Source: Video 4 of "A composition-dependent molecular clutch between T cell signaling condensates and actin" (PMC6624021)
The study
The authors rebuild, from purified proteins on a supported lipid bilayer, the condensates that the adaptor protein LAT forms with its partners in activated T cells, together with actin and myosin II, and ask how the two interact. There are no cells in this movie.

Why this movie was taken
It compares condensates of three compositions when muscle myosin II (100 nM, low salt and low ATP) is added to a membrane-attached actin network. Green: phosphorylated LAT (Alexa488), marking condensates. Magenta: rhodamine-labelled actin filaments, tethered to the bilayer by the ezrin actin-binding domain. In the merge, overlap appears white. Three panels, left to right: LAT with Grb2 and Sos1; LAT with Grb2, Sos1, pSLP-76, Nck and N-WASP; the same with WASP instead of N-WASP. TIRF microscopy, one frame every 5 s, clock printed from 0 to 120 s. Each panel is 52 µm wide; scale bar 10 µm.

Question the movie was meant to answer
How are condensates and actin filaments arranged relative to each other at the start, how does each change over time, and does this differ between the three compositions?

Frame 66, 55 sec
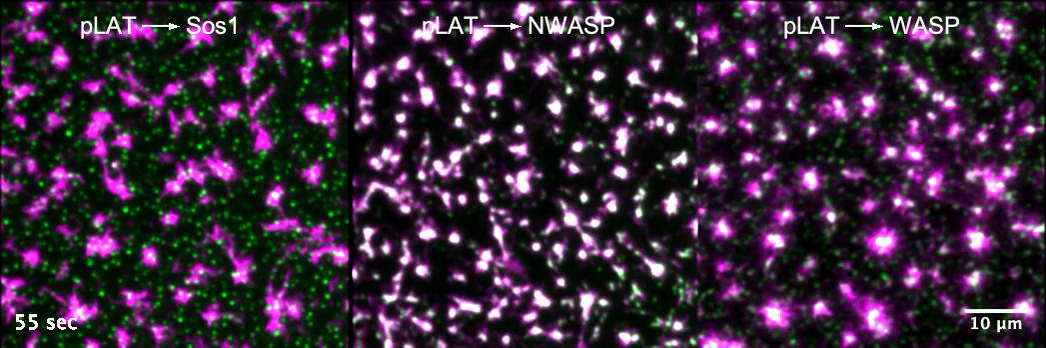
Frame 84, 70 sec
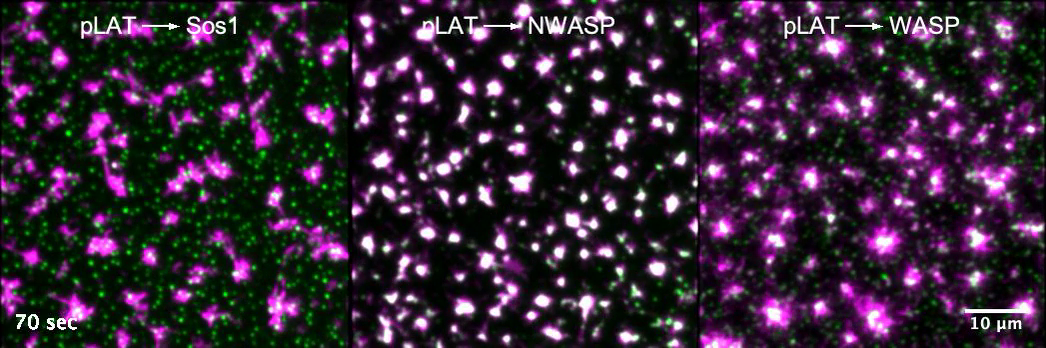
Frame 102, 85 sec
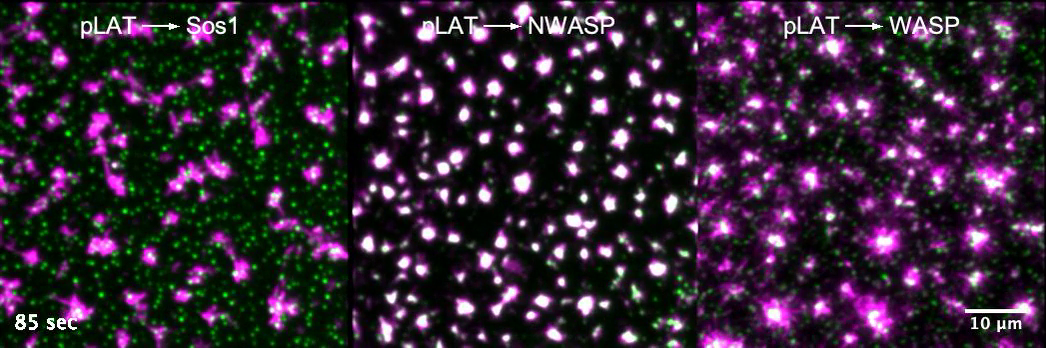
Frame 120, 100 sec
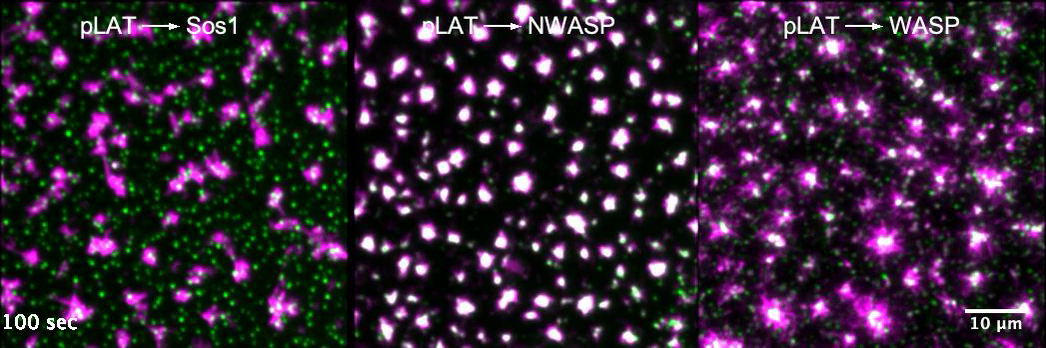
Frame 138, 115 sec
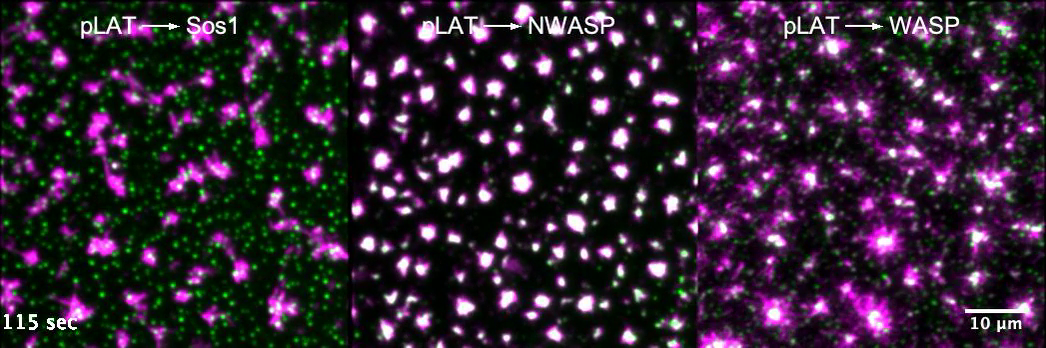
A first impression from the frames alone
WASP clumps become spiky, aster-like bodies after contraction has slowed. At 40–55 s these clumps are blunt masses with a smooth actin rim. From about 65 s, and most clearly at 95–120 s, actin spikes radiate from a LAT-rich core, and the triangular clump gains a thin tail at about 100 s that is still there at 120 s. Contraction alone should draw arms in, so late spikes are unexpected. Neither the N-WASP foci nor the Sos1 clumps show a comparable halo. Known biology: muscle myosin walks toward barbed ends and can sort filaments into polar asters. Inference: moderate WASP adhesion may hold filament sides or ends at a fluid core while their far ends splay out or rebind ezrin tethers. Elongation or recapture of loose filaments is an alternative.

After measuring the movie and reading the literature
Late actin spikes, partly a refocusing effect
In the WASP mixture contracted actin clumps look spikier late in the movie, but much of this comes from the image going out of focus during contraction and back in; of three large clumps followed closely, one clearly gains spikes at steady focus, one gains a little and one gains none.

When muscle myosin is added to a membrane-bound actin network, the network collapses into clumps. The first reader saw clumps in the WASP mixture turn spiky after contraction slowed and proposed that WASP condensates hold filaments in an aster.

The main test went against a panel-wide effect. Isolated LAT puncta broaden from about 2.1 to 2.4 px at 30-55 s in the WASP panel only and are back to 2.1 px by 60-65 s, so the 'blunt' stage is the out-of-focus stage. Spike contrast rises from 12.5 at 50 s to 15.1 at 120 s (14 of 21 clumps up, p=0.035), but blurring the late image by 0.6-1.3 px removes the difference, and at matched focus, 65 to 120 s, only 13 of 21 rise (p=0.37).

Something remains. Of three large clumps followed, the round one at x=883, y=241 goes from 9.1 to 13.3 to 21.3 at 50, 65 and 120 s and still scores 19.2 after blurring. A second gains modestly. The triangular clump, one of the two named, gains nothing, and its upper-left arm is already present at 40 s. The contrast with the neighbours is real: spike contrast falls steadily around Sos1 and N-WASP clumps.

Faint actin also behaves differently. From 60 to 120 s the surroundings brighten at 26 of 33 WASP clumps, against 11 of 48 N-WASP and 0 of 35 Sos1 clumps. With the scale bar excluded the gain from 55 to 120 s is small, about 3% near clumps and 6% far away, while the other five compositions measured lose actin. A ring close to the clump edge shows no gain (9 of 21 up), so the trend depends on where one looks.

What is seen is a focus recovery, one clearly spikier clump and a slight late rise in faint actin. The cause is untested. Loose filaments recaptured from solution is my inference; no wash after actin incubation is described, but no landing was followed, cores are saturated, and there is one WASP contraction field. A polar aster needs labels for filament ends and myosin.

The paper already calls the end products stable asters, and its supplement shows ragged or spiky rims for other compositions. The nearest other work opened, PMC7175421, describes contraction into static asters as ATP falls. The late timing is all that is left as new, and focus weakens it.

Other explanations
Focus recovery alone, about 22%. For: no panel-wide gain at matched focus. Against: clump (883,241) keeps rising from 65 to 120 s and survives blurring, and sharper focus should not brighten the far field; but that is one clump, picked from three.
WASP-specific asters in which condensates hold filament ends or sides (the first reader's reading), about 8%. For: spike-like arms around a LAT-rich core. Against: 13 of 21 at matched focus is chance level, the triangular clump gains nothing, spiky rims occur in other compositions. Polarity and myosin are not labelled: untested.
Relaxation as ATP runs out, about 5%. For: cores dim while surroundings brighten slightly. Against: Sos1 and N-WASP cores dim as much or more, and published ATP loss ends in a static contracted state.
Filament growth from monomer, about 2%: added actin was pre-polymerised and no nucleator such as Arp2/3 is listed in the table read; residual monomer was not tested.
Display rescaling: unlikely, since WASP-panel LAT far-field signal falls from 20.8 to 18.8 while actin rises; per-channel rescaling cannot be fully excluded.

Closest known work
PMC6624021 (source, opened): same movie, and nearest: calls the end products stable asters and shows ragged or spiky rims for other compositions. Left as new: only late spike gain in one WASP clump and the small late actin gain, cause unknown.
PMC7175421 (opened, passages): membrane-bound actin and muscle myosin contract into asters as ATP falls and end jammed and static; no condensates and no late spikes in the passages read.
PMC5429089 (opened, passages): contraction into stable aster-shaped clusters on phase-separated bilayers; lipid domains, not LAT.
PMC3388086 (opened, passages): bulk crosslinked gels, clusters linked by arms of several filaments; not late free spikes.
PMC6171965 (abstract only): model of actin asters that form and disassemble.

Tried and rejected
The 'radiality' index was biased by the brightness gradient around clumps and not used. Angular spread in fixed rings rose in WASP (18.0 to 25.2, 65 to 120 s) but also in N-WASP (17.5 to 22.3), so it does not separate the panels, and was replaced by the azimuthal measure of a check. Early high-pass LAT statistics looked constant; puncta fits then showed the focus dip. Distance profiles in a check include part of the scale bar, so a check values are preferred. The 120 minus 50 s map shows clump shifts as well as diffuse gain. Eight literature searches found no matching report.

